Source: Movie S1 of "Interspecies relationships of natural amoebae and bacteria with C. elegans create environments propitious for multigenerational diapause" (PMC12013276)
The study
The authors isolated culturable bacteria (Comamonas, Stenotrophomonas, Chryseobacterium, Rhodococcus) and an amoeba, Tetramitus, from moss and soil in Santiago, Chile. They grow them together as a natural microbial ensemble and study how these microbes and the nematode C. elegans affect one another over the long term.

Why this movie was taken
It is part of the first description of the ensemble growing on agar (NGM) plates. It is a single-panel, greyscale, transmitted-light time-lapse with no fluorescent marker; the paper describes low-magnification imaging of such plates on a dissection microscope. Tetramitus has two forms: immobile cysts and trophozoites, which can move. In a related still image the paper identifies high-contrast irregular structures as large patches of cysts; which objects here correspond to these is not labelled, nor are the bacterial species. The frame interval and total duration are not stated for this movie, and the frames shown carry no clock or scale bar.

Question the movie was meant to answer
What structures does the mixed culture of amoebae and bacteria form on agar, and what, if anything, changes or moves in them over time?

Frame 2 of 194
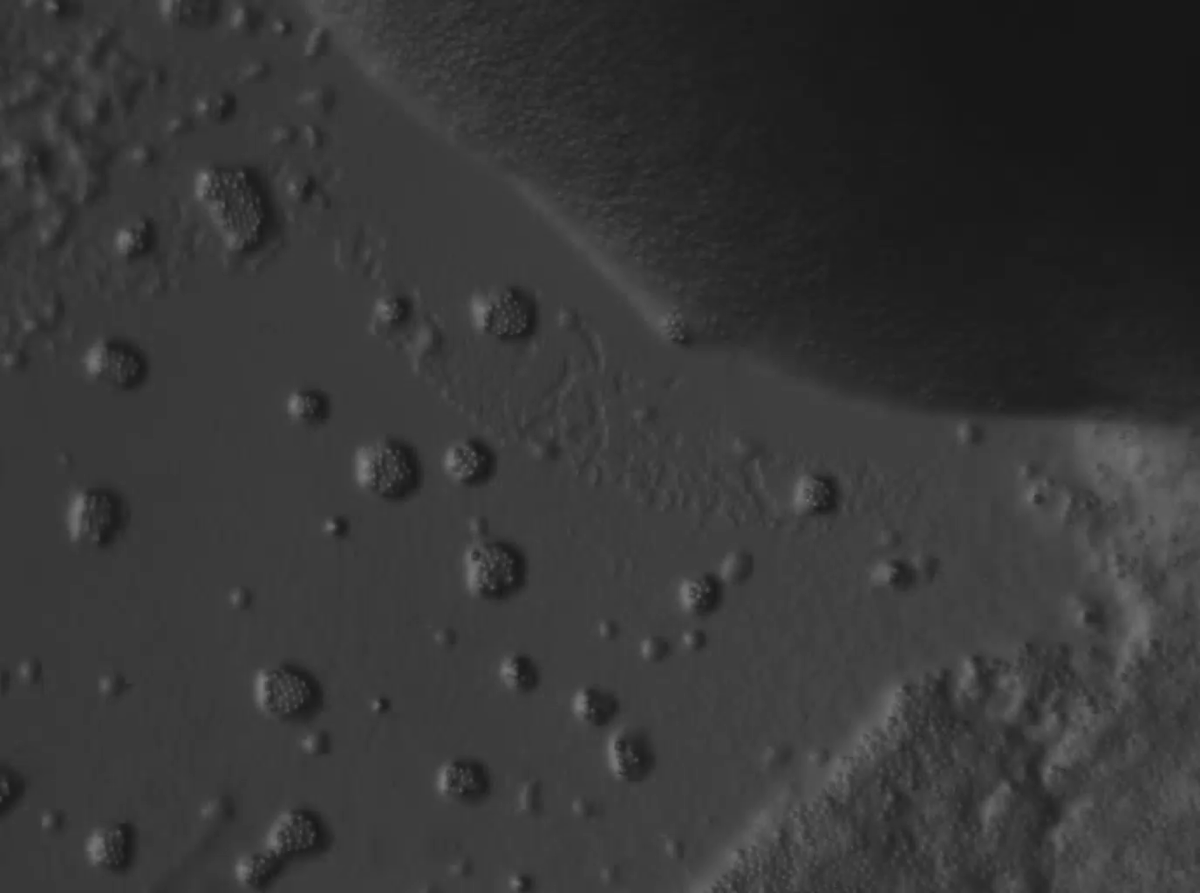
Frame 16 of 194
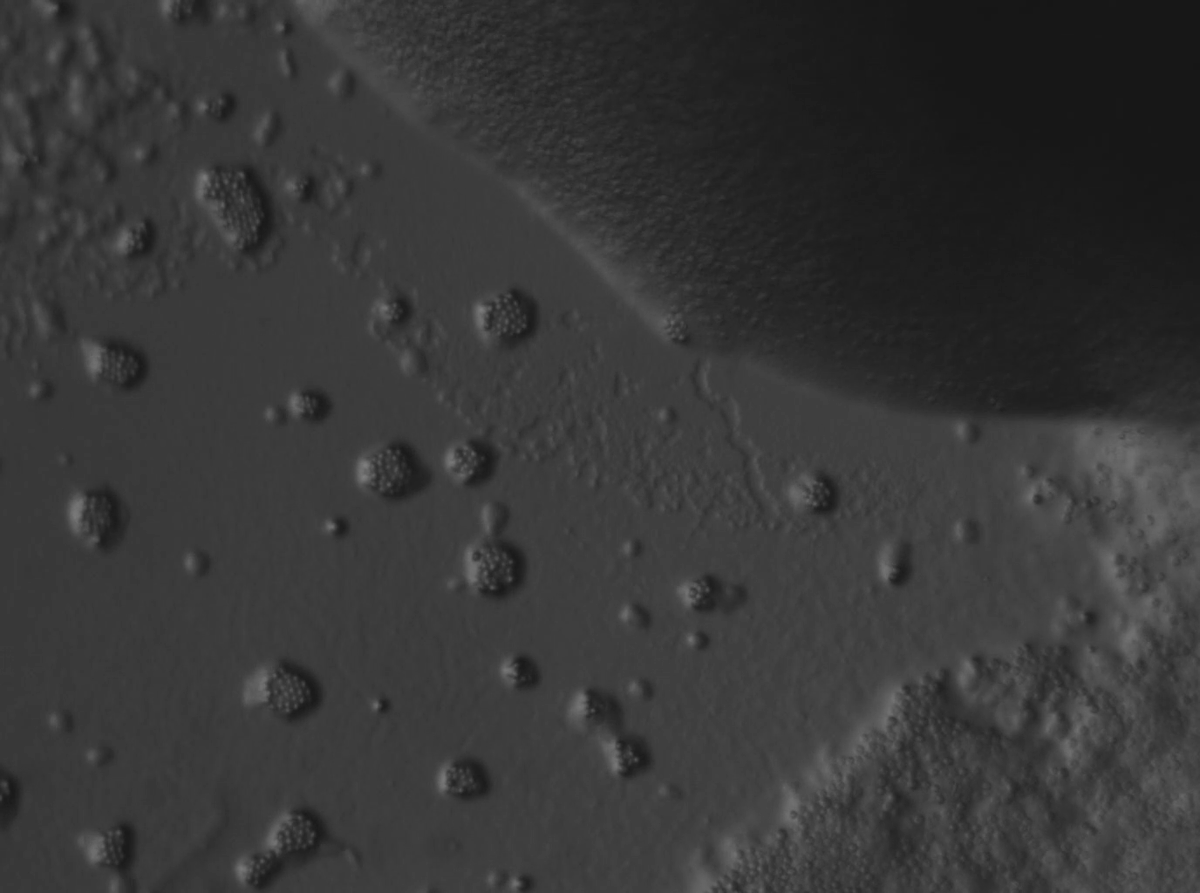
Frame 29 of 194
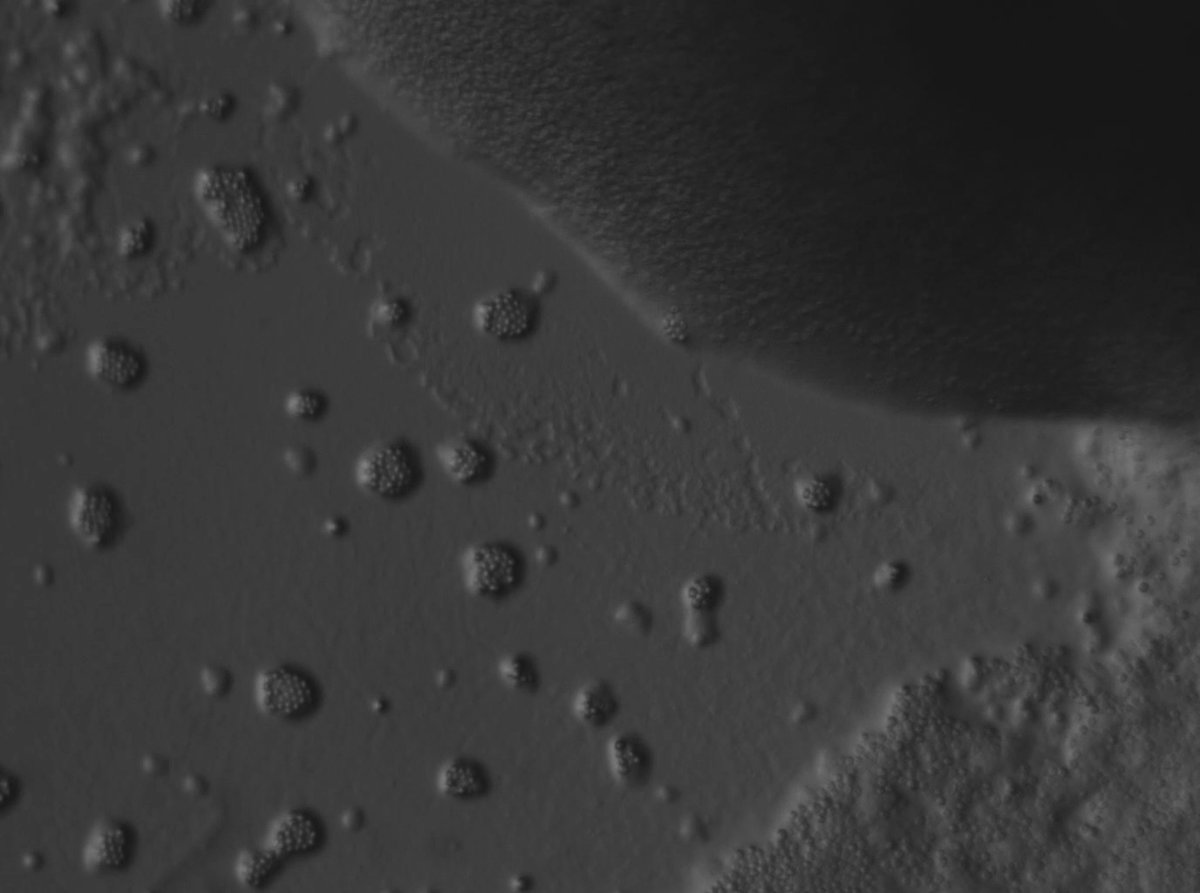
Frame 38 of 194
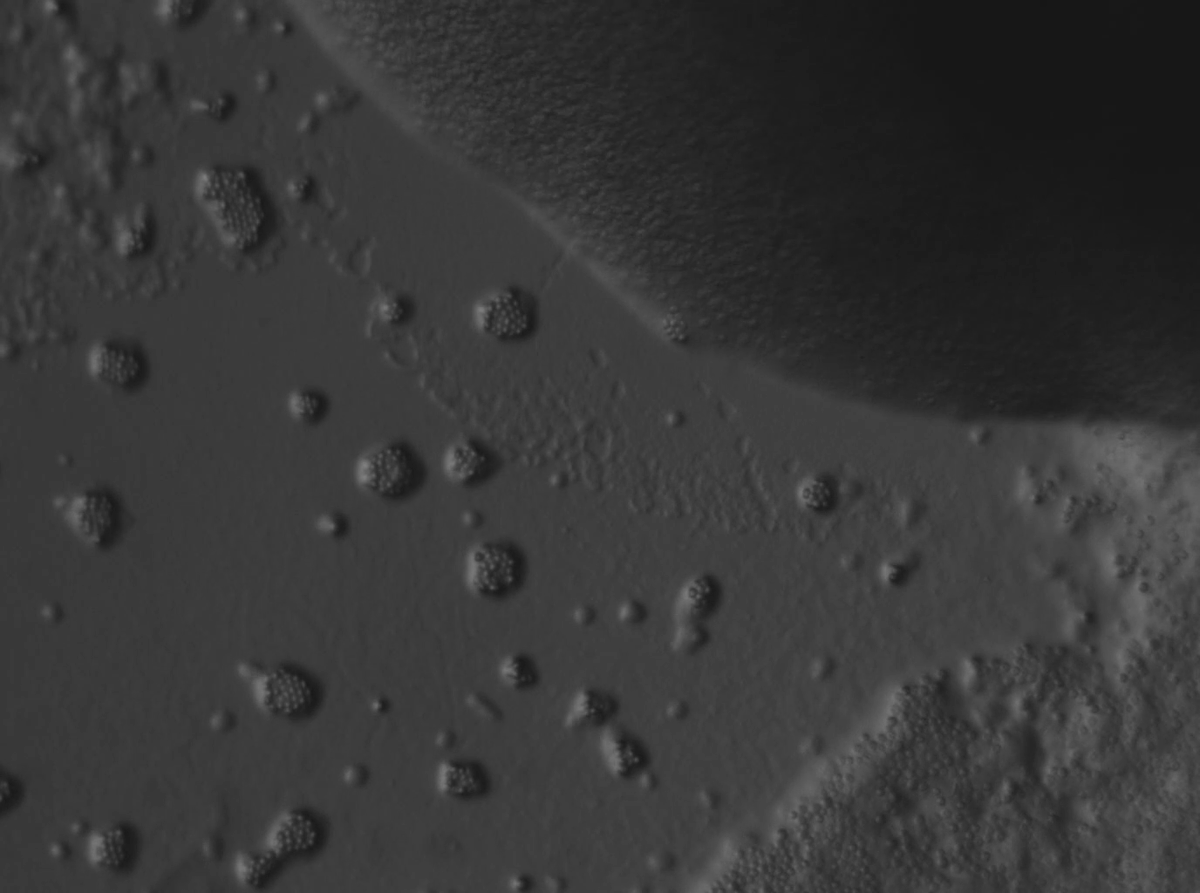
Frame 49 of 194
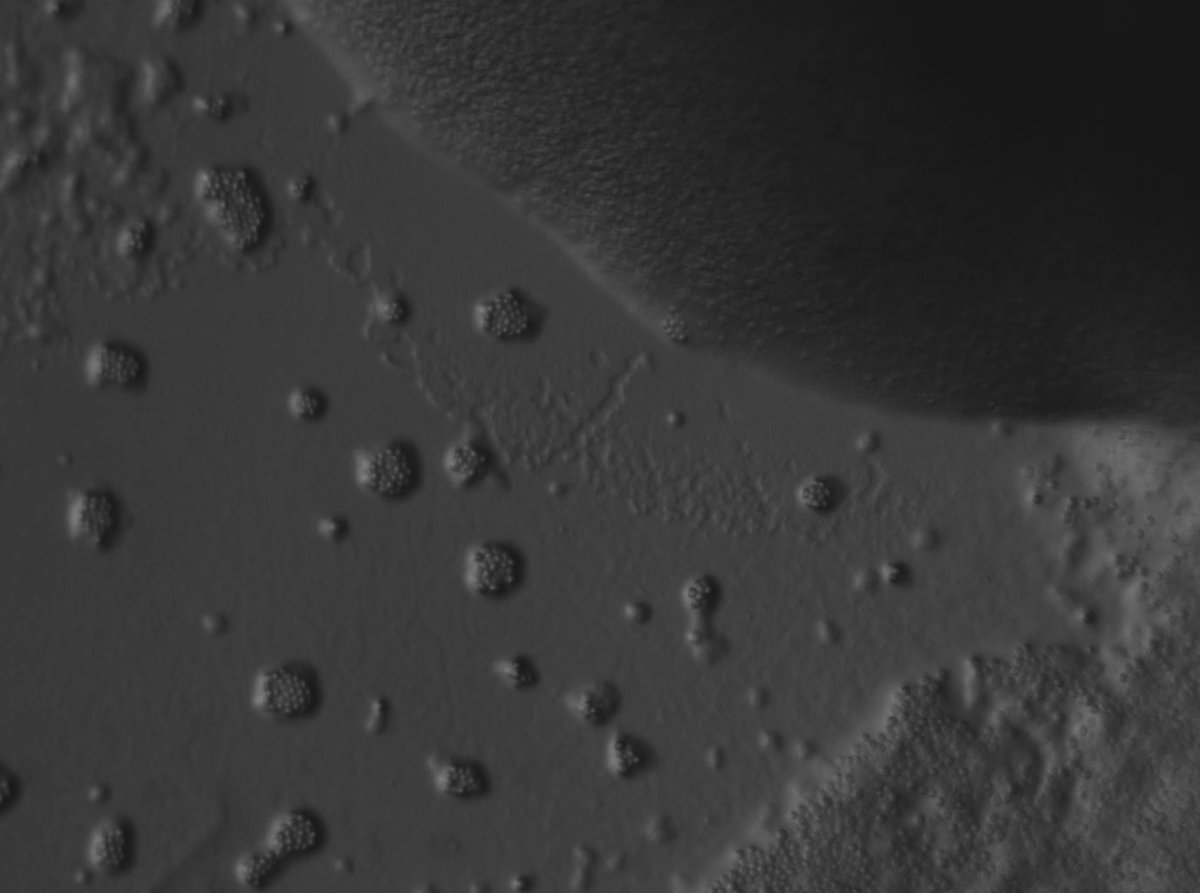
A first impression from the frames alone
Many amoeba visits without visible growth or rearrangement of the granular clusters. Smooth cells repeatedly attach to the mounds, stretch around them and leave, yet the granular cores keep their places and show no obvious added granules. If the granules are cysts, visiting in this window is separate from building or dissolving a cluster. The visits could be grazing on trapped bacteria, adhesion traps, or sampling of a dormant group. The fixed cores are seen; cyst identity and the purpose of the visits are inferred.

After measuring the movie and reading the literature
Amoebae keep moving around clumps with fixed cores
Clumps of apparently dormant amoebae keep their packed centres in place in all 15 clumps measured while something, seen in close-up to be active amoebae, keeps moving at the edges; one clump probably became larger, though a second measurement did not show it.

What cannot be tested comes first: this movie has no inert decoys of mound size, no cyst-wall stain, and cells that merge optically with the mounds, so the purpose of visits and any encystment at the rim remain open.

On this plate granule-packed mounds sit on bare agar among smooth crawling cells. The source paper labels objects of the same appearance as Tetramitus cyst patches (Fig 1B); the identity here is inferred from that. The cores are fixed: 15 of 15 correlate at 0.94-0.997 between early and late frames, without drift, and 177 of 199 granule peaks in 14 mounds persist. Smooth cells attach, stretch and leave, seen closely at mound A.

The word 'visits' needs adjusting. Rims of 16 of 16 mounds show motion in 77-98% of frames, and 14 of 16 exceed the 95th percentile of empty virtual rings in density. Two do not, and stationary single granules overlap the lower mounds, so this is persistent rim motion, not proof of attraction. Surface film at a raised object could explain it equally well.

Whether any mound grows is uncertain. By stably occupied area 3 of 11 mounds rise more than 10%, A most (+34%), 7 stay within 7%, and one shrinks 21%. By a cruder footprint A changes only +1% and F +2%, although A's first window there contains a passing cell, while Q rises 20% and R, H and J fall. At A the added smooth material does stay to the end by eye, and the rim falls quiet, but much of the area gain came before it did. R, N and J quieten without gain, so a quiet rim is not a sign of growth. Added granules cannot be counted reliably. The reader's 'no visible growth' is thus doubtful at A and stands for most other mounds. Two single cells round up and stop; contact with another cell came first, but no causal link was tested.

In Movie S2 similar mounds condense from crowded cells and freeze, without resolving visits; S3 and S4 contain no mounds.

The paper describes cysts, trophozoites and their conversion, but the parts read do not measure behaviour at patches. Clustered encystment with central cysts is known in Acanthamoeba (PMC9806144) and within Entamoeba aggregates (PMC6079502). What remains new is modest: persistent motion around unchanging cores in Tetramitus on agar.

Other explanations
Causes of lingering (may coexist; none is tested):
1. Passive retention by surface film or adhesion at any raised object. For: cells bridge mounds to small neighbours; single granules overlap the lower mounds in rim density. Against: nothing decisive; singles are smaller than mounds. 0.5.
2. Grazing on trapped bacteria. For: Tetramitus feeds on bacteria; Fig 1A mentions pools of bacteria and trophozoites. Against: no bacteria resolved, no core erosion. 0.2.
3. Response to the cysts themselves. For: only location. 0.2.
Relation to building:
4. First reader's version, visiting without building in this window. For: 7 of 11 mounds within 7%, A +1% in a check, granule gain undecided. Against: A +34% in a check with material staying by eye; C +13-15% in both measures. 0.5; I cannot exclude it.
5. Hatching at the rim. For: I loses 21%, R, H and J lose footprint in a check. Against: no hatching seen; those a check losses may be passing cells in the first window. 0.1.
6. Artefact of relief, compression or drift: 0.03 for fixed cores and moving cells; about 0.4 for the 12-13% area gains and higher for granule-count changes.

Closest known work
Nearest opened paper outside the source: PMC9806144 (passages), Acanthamoeba trophozoites aggregate and encyst in spheroids with cysts at the centre. Same: clustered cysts with active cells. Differs: genus, contact lens in liquid. What is left as new is only the description in Tetramitus on agar: motion persisting at the rims of patches whose cores stay fixed.
PMC12013276 (source, opened by passages and figures): same patches and cells, no per-patch behaviour in what was read.
PMC6079502 (opened by passages): Entamoeba invadens cysts form only inside aggregates; differs in being lectin-mediated, in liquid, focused on cell fusion.
PMC12626805 (not opened, abstract opening only): Acanthamoeba motility and encystment time-lapse.

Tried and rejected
Whole-image phase correlation failed; local high-pass registration used. Median-relief footprint was contaminated by passing cells, and disagrees with the 80%-occupancy area for A, F and Q; I prefer a check for A because its a check baseline contains a visitor, but report both. A check fails for L, T and one window of C. Granule peak counts rejected as growth evidence. Rim on-time is weak alone (unnormalised threshold, virtual 95th percentile 95%). Visit-by-visit dwell statistics were not possible. My earlier claims that growth was clearly shown, and that quiet rims accompany growth, are withdrawn: R, N and J quieten without gain.

